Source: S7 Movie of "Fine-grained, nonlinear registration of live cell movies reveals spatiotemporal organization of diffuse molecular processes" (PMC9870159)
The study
The authors develop an image registration method that warps every frame of a live cell movie onto one reference frame of the same cell, so that signals can be followed over time at fixed subcellular positions. They apply it to the diffuse cytoplasmic protein Profilin and to Actin.

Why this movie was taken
A U2OS cell with endogenously SNAP-tagged Profilin, mNeonGreen-Actin and the membrane marker Halo-CAAX (used to compute the warping) was treated with 25 μM Blebbistatin, a myosin II inhibitor, to induce symmetry breaking, the change from a rounded to a polarized shape. Left column: before symmetry breaking; right column: after. Top row: original Actin; middle row: Actin remapped to the reference shape; bottom row: Profilin coherence (how similarly Profilin intensity fluctuates in neighbouring pixels), in moving windows of 25 time points. No colour key is given. Spinning disk confocal, one frame per 5 s; scale bar 10 μm.

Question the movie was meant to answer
How is Profilin coherence distributed across the cell before and after symmetry breaking, and does it differ between the two phases?

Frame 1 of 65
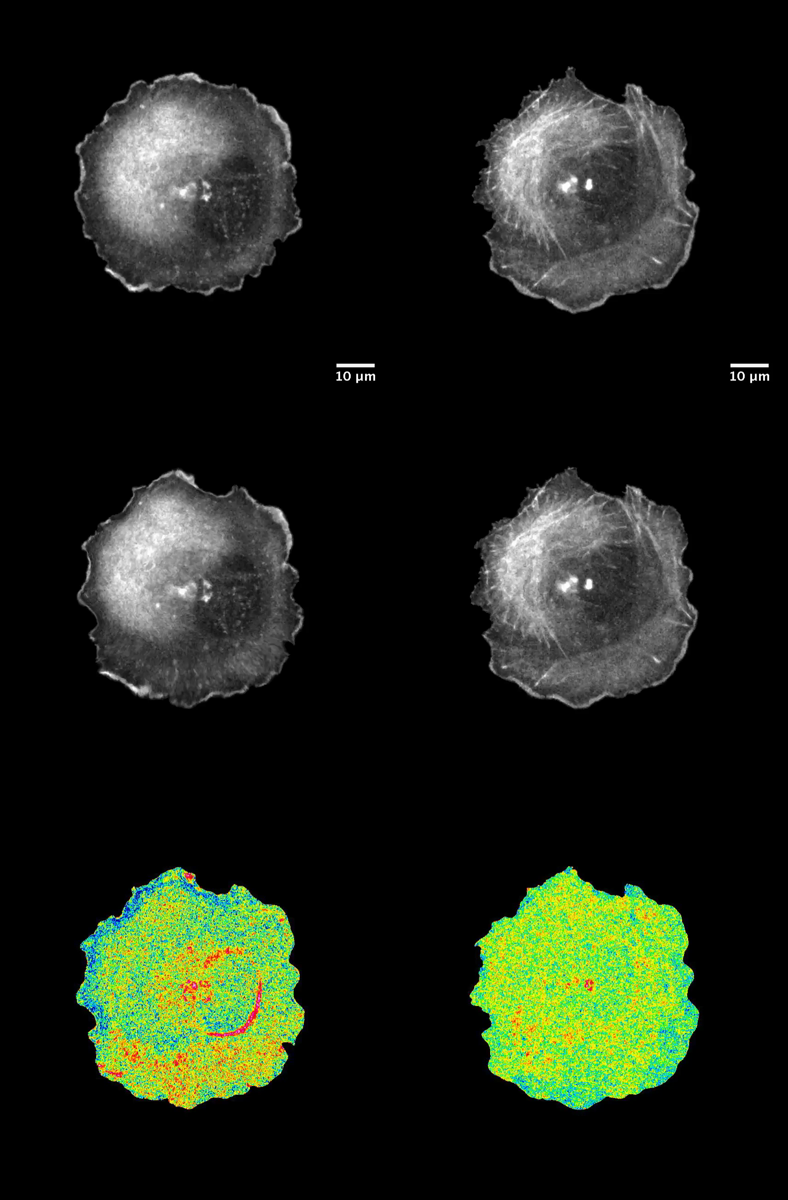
This U2OS cell moves its edge by polymerising actin against the membrane, while myosin II contracts the actin network behind it. Profilin, small and diffusible, binds actin monomers and delivers them to growing filament ends, so neighbouring sites may gain and lose it together where it is recruited or transported collectively. Blebbistatin weakens myosin II contraction, which can upset the balance that keeps a cell round. The experiment asks whether local Profilin coordination changes as the cell polarizes. Both columns show one cell in two phases.

Before symmetry breaking, mNeonGreen-Actin forms a thin, scalloped rim around nearly the whole edge, thickened in a few patches that are probably active protrusions. A diffuse actin-rich area lies to one side of the darker, presumably nuclear, region, and few bundles are visible. After, actin is asymmetric: bundles and radial fibres gather on one flank, and a broad, smoother lamella spreads on the opposite side.

If the map's warm end means high coherence, Profilin coherence before is patchy: high on the future lamella side, low along the opposite margin. A high-coherence arc borders the presumed nucleus and may reflect nuclear movement, which remapping to the cell outline need not correct. Afterwards coherence is more even, but already lower along the lamella edge than on the radial-fibre flank. Both regional patterns match the warping: before, remapping stretches the future lamella side by about 6% and compresses the opposite margin by about 9%; after, it slightly compresses the lamella. Stretched neighbours share source signal, so Profilin need not cause the contrast.

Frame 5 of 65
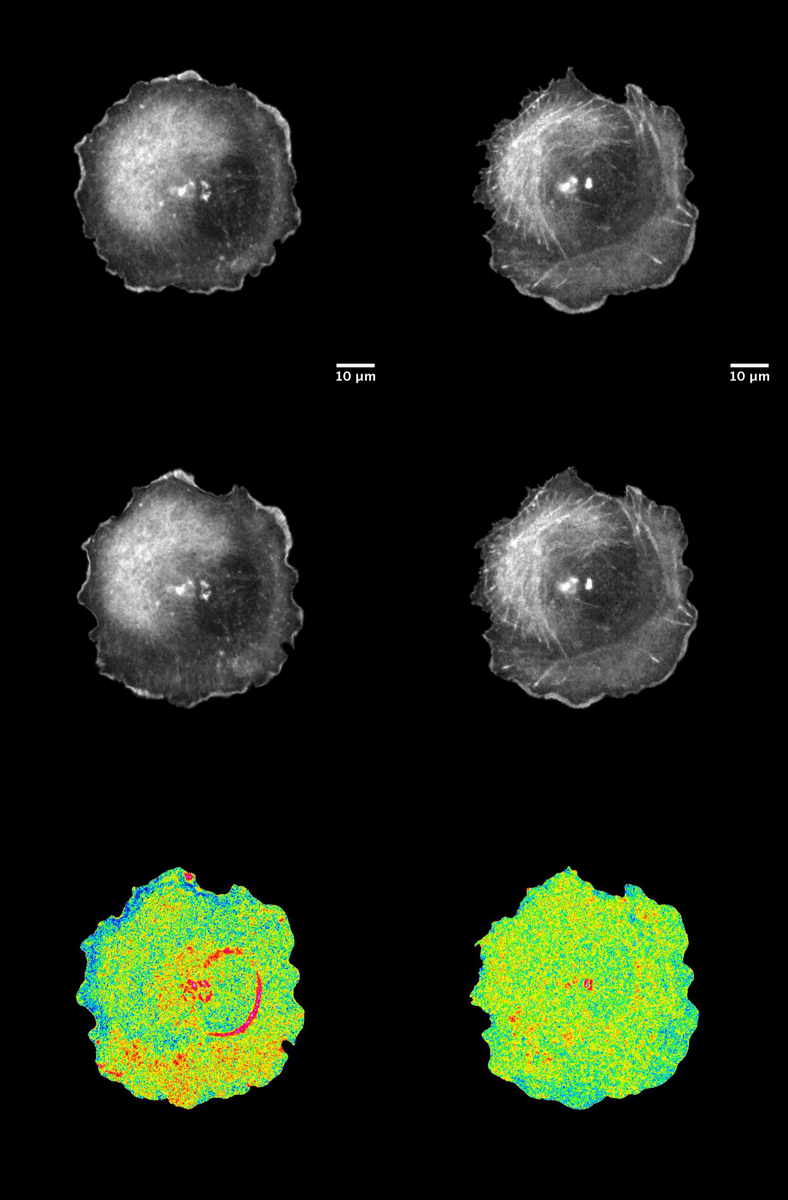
Over these 20 s the cell redistributes actin assembly along its edge, while its overall organisation stays the same. Before symmetry breaking, the strongest actin-rich rim patch, on the future lamella side, shifts along the margin, then shrinks and fades, while the patch at the opposite pole persists. The remapped view shows the same sequence, so this is actin turnover rather than cell displacement. Probably Arp2/3-driven assembly dies down at one site as a neighbouring site takes over. A diffuse actin cloud also brightens just inside the margin. After symmetry breaking, a stretch of lamella edge thickens into a dense actin band, consistent with renewed protrusion, while the flank bundles barely change, as expected of longer-lived structures.

Profilin coherence hardly changes in either phase, partly because consecutive 25-point windows share most of their data. In both phases, high-coherence spots sit near the bright central actin aggregates, so small movements of those bodies, rather than Profilin signalling, could produce them.

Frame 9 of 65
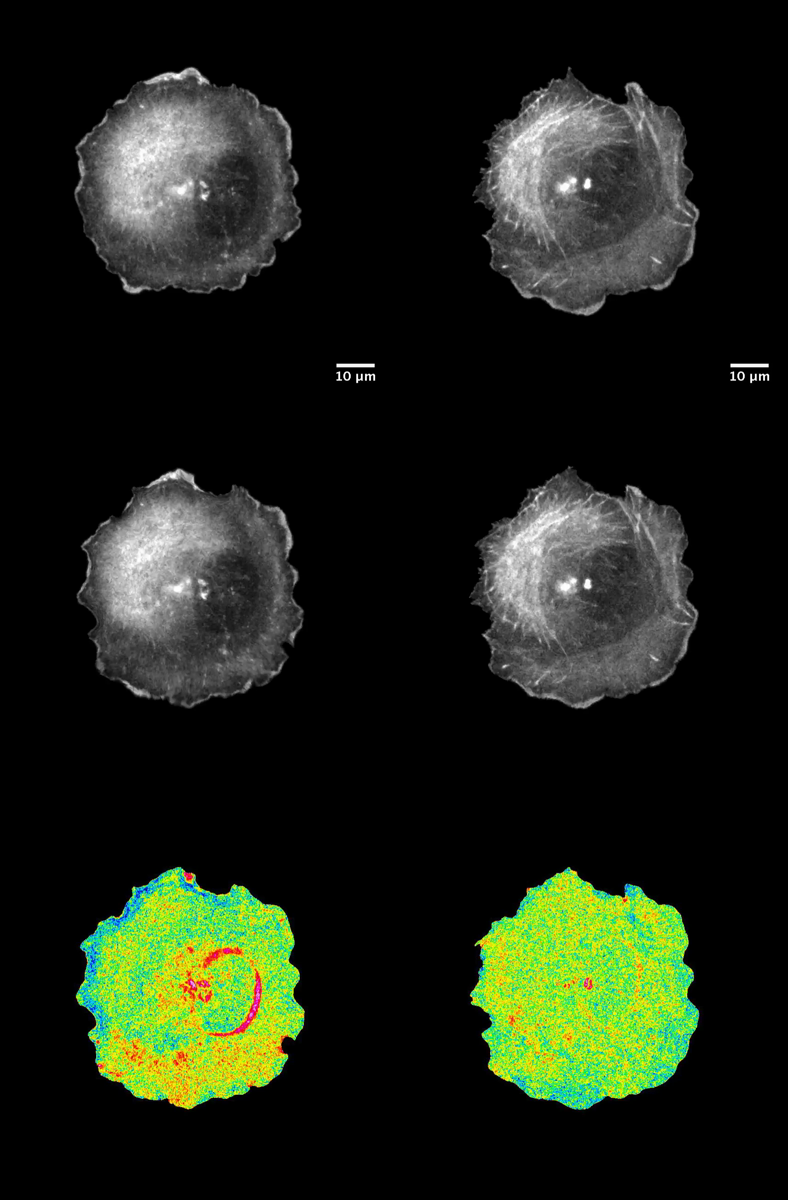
The cell keeps remodelling its actin edge piecemeal, with no change in overall polarity. Before symmetry breaking, the rim patch at the pole opposite the future lamella becomes denser and broader and pushes that edge out by about 1 μm from its starting position, while the neighbouring rim patch thins. The thickening also appears after remapping, so actin is probably being added locally at one site as assembly weakens at another, and at the pole it drives real protrusion. The diffuse cloud noted earlier inside the margin fades, suggesting a short-lived actin network that disassembled within tens of seconds.

After symmetry breaking, the dense band at the lamella edge narrows and shifts along its bulge toward one side, so assembly is moving along the edge rather than simply stopping, and the bulge itself creeps outward by about 0.6 μm. The short bundles inside the lamella weaken slightly, whereas the flank fibres hold their pattern, consistent with slower turnover in bundled actin.

Profilin coherence keeps its regional pattern in both phases. It does not visibly follow these actin changes, but the 25-point window (about 2 min) would blur such brief events.

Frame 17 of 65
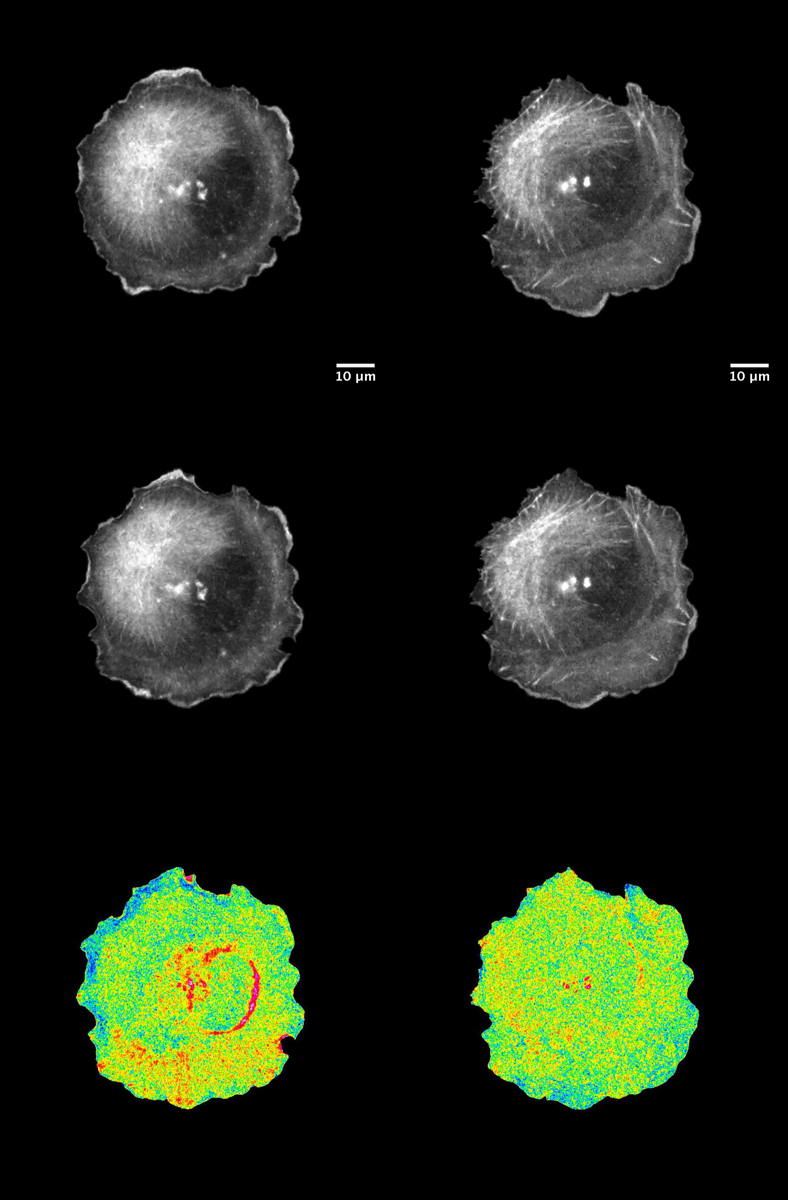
Before symmetry breaking, the cell organises its interior actin over these 40 s while keeping a rounded, scalloped outline. The diffuse actin-rich area resolves into fine radial fibres, clearest along its borders. An actin band strengthens around the far side of the dark, presumably nuclear, region, and thin arcs appear just inside both the polar protrusion and the future lamella margin. Filaments are probably aligning or bundling through crosslinkers, with residual myosin possibly contributing, although a slight focus shift could also sharpen them. The polar patch pushes its edge further out, to about 1.5 μm beyond the start, so the strongest protrusion is on the side opposite the future lamella.

After symmetry breaking, short bundles inside the lamella become more distinct, and the dense actin band concentrates on one side of its bulge, which has now advanced by about 1.2 μm; this is continued local protrusion. The long bundles on the flank next to the lamella fade slightly and begin to drift inward, so my earlier view of stable flank fibres holds only for the opposite, radial-fibre side.

Before symmetry breaking, the high-coherence arc thins and shifts slightly inward, supporting movement of the nuclear border as its source. Profilin coherence otherwise keeps its regional pattern. After, a faint arc also lies at the far nuclear border, much weaker than before.

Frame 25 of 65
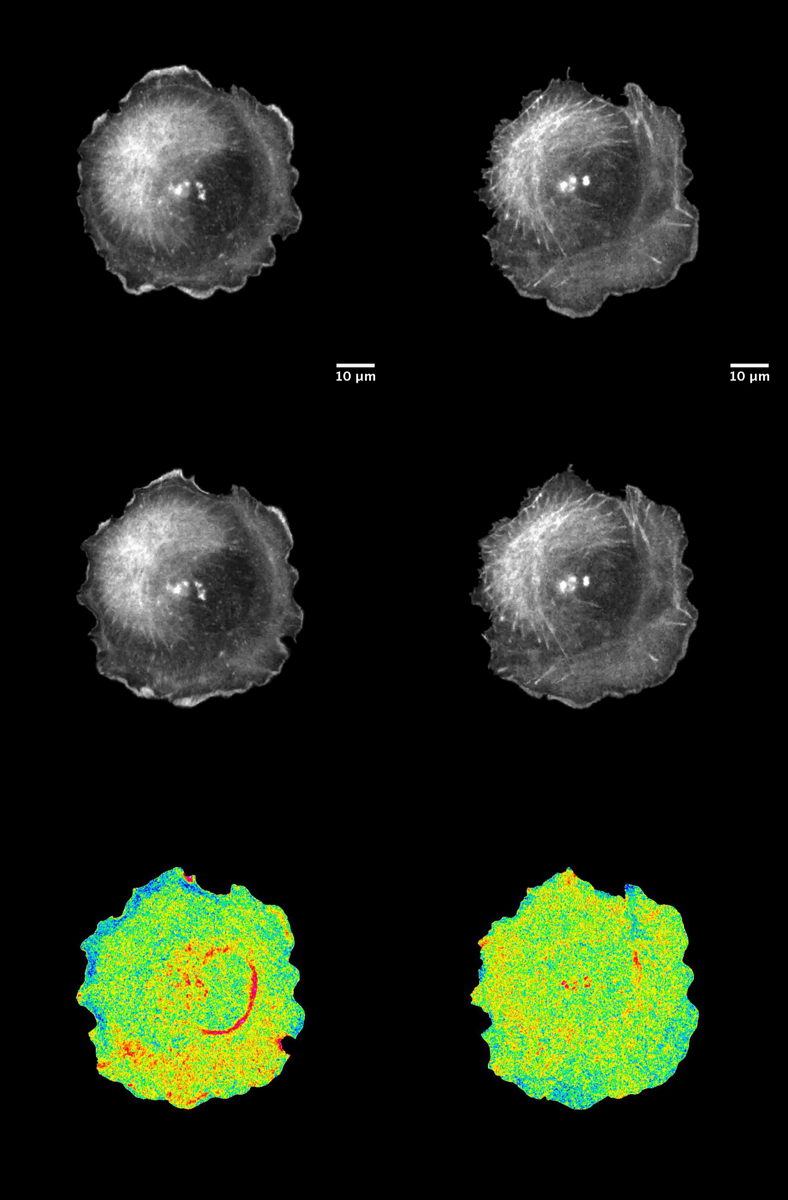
After symmetry breaking, the flank bundle beside the nuclear region is sliding inward as a whole, moving about 2.4 μm toward the nucleus over these 40 s near the lamella, while a second actin band stays at the flank edge. This looks like a cable detaching laterally or being pulled straight; with myosin II inhibited, residual tension or flow from newly assembled actin could drive it. At the lamella edge the dense actin band thins and its bulge flattens, while the lamella stays spread and its inner boundary becomes clearer, perhaps where loose lamellar actin meets the cell body. A thin spike, probably a filopodium, again projects from the opposite pole, where one was present earlier and then briefly lost.

Profilin coherence rises in a narrow streak just where this bundle is sliding, with a low-coherence strip continuing toward the edge. A structure sweeping through fixed pixels is enough to produce the streak, so it need not mean Profilin recruitment.

Before symmetry breaking, the corner rim patch shrinks as a new lobe protrudes on the neighbouring future lamella margin, by about 0.9 μm, and the far-side perinuclear band becomes more distinct. The pole also still protrudes, so edge activity is not yet one-sided. High coherence near the centre weakens, while the nuclear arc and the broad regional contrast persist.

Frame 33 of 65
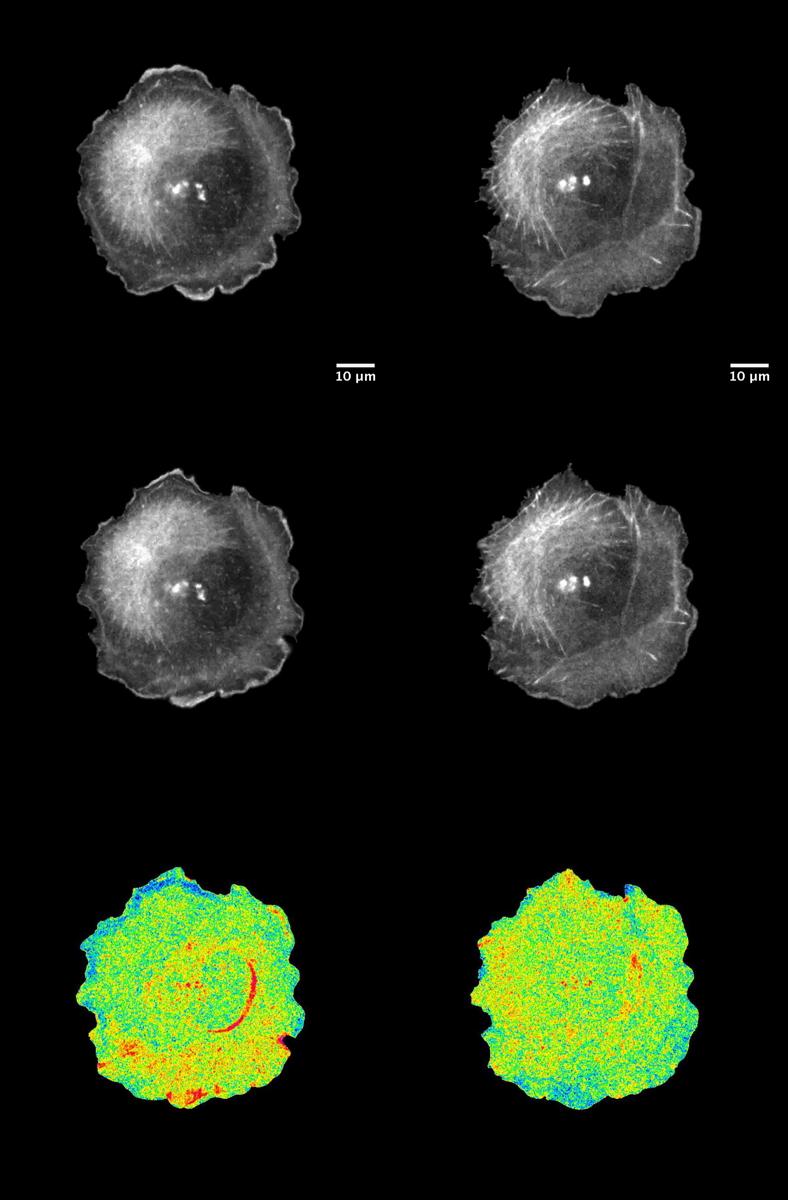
Before symmetry breaking, the cell shifts actin assembly toward its future lamella side: the lobe already forming on that margin brightens and advances to about 1.4 μm beyond its start, while the rim patch on the flank near the opposite pole fades. The polar patch itself persists, so two opposed sites are still competing. The rim changes survive remapping, so local polymerisation probably shifted between sites. Profilin coherence strengthens in a compact spot at this same margin, as expected if Profilin is recruited collectively where filaments grow. However, remapping stretches this part of the edge strongly, and stretching or imperfect edge alignment could also raise coherence. The nuclear arc shortens and the central spots weaken.

After symmetry breaking, the lamella stays spread while the flank bundle makes its fastest move: its part near the lamella sweeps another 5 μm toward the nucleus in 40 s and straightens into a long, thin fibre reaching down to the lamella's inner boundary. The fibre is thus an existing cable that moved and straightened, probably under tension, rather than one newly assembled here. The coherence streak widens into a patch over the zone the cable is crossing, which favours sliding as its source. Elsewhere, coherence is fairly even apart from the lower lamella edge.

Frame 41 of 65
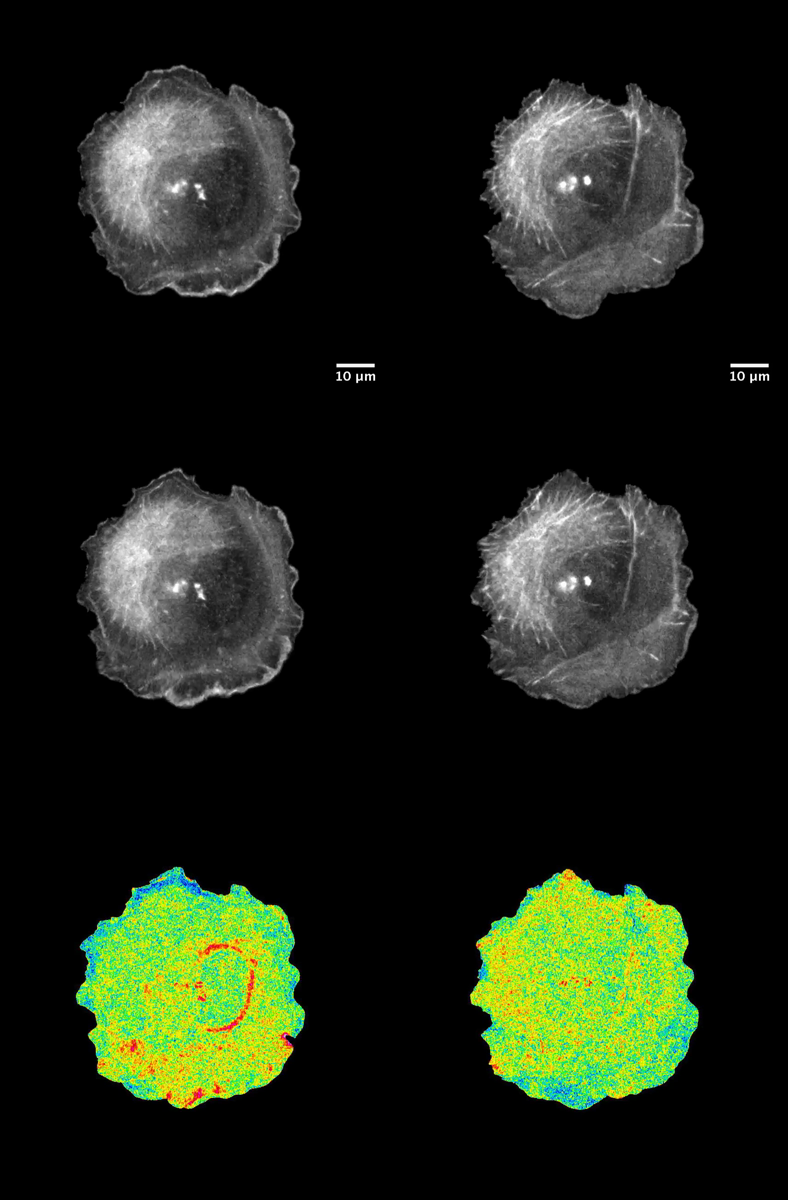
Before symmetry breaking, the cell moves its edge activity to one side: the polar rim patch, dominant until now, collapses within these 40 s, while separate patches on the future lamella side join into one longer protrusive front. The small lobe persists while the neighbouring notch fills and the rim thickens toward the adjacent flank. The actin arc behind this margin becomes clearer and is moving steadily away from the edge, at roughly 1 μm/min. Actin behind the front is therefore flowing inward as the edge advances, even with myosin II inhibited, so pushing by new polymerisation may contribute. The outline remains rounded but more lobed.

Profilin coherence does not spread with this front: its marginal spots stay confined or shrink, weakening the recruitment explanation I gave earlier. The nuclear arc instead lengthens into a nearly closed outline, favouring nuclear-border displacement or shape change.

After symmetry breaking, the long fibre almost stops sliding and strengthens near the cell edge but loses its lower stretch, so its continuity was temporary. The neighbouring coherence patch dissolves as the sweep slows, as expected if movement caused it. The polar spike disappears, probably by retraction, and the polar margin draws back, while one lamella corner pushes out to about 2.2 μm beyond its start. Coherence stays comparatively even away from the low lamella edge.

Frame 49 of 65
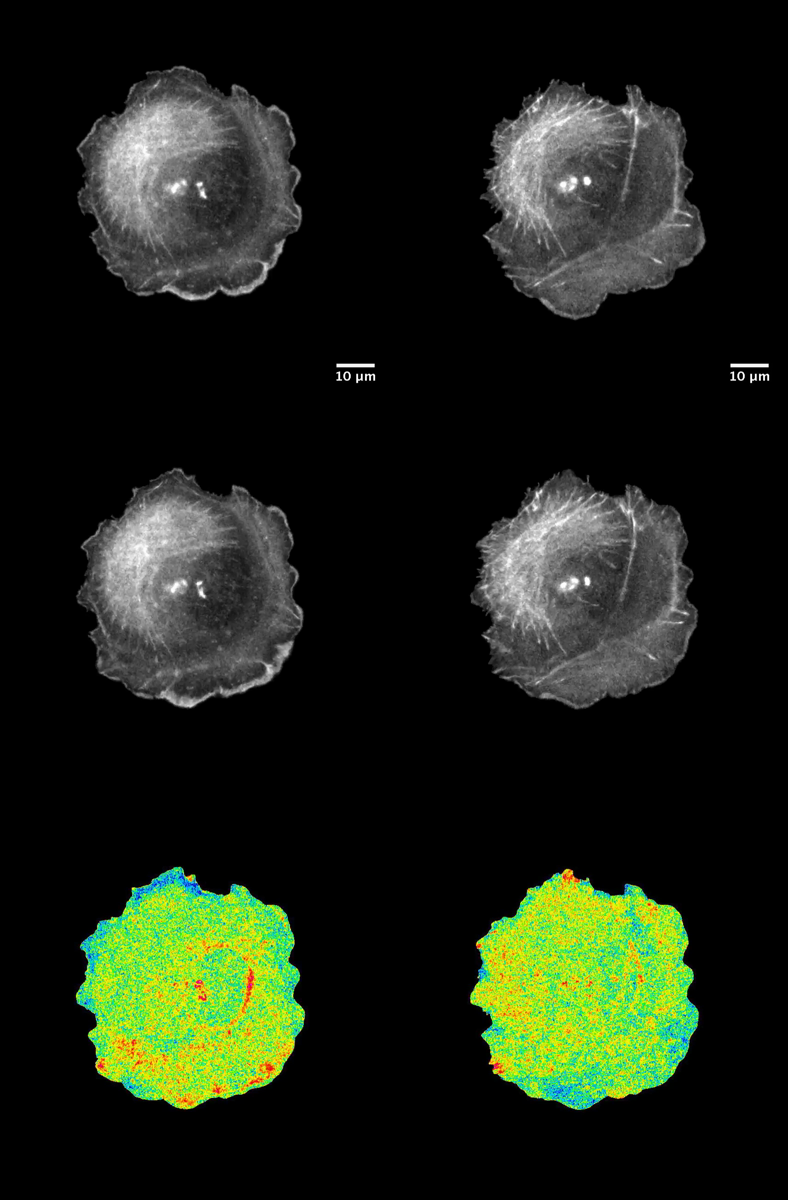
Before symmetry breaking, the cell pushes its future lamella front outward by about another 0.5 μm and concentrates actin along the rim. The arc behind the front keeps moving inward, so the gap between arc and rim widens and its actin-poor pockets become clearer. Edge assembly and rearward flow are thus separating a thin protrusive rim from an older, compacted arc. In spreading cells, slow lamellar flow of 0.05–2.5 μm/min has been reported [PMC2535565], and this arc, near 1 μm/min, falls within that range. Radial fibres along the border of the actin-rich area also sharpen, while the margin between the pole and the radial-fibre flank stays drawn in.

Profilin coherence loses much of the nuclear outline, leaving mainly its far-side segment, so the near-closure was transient, as expected if nuclear displacement within each window produces it. Small high-coherence spots now line the active front, partly restoring the link to edge assembly, although residual edge misalignment or stretching could mimic it.

After symmetry breaking, the lamella stays spread, one corner keeps bulging slowly outward, and its inner actin boundary sharpens. A faint coherence streak remains near the long fibre, and spots strengthen at the opposite pole and one cell corner, while the lamella edge stays low.

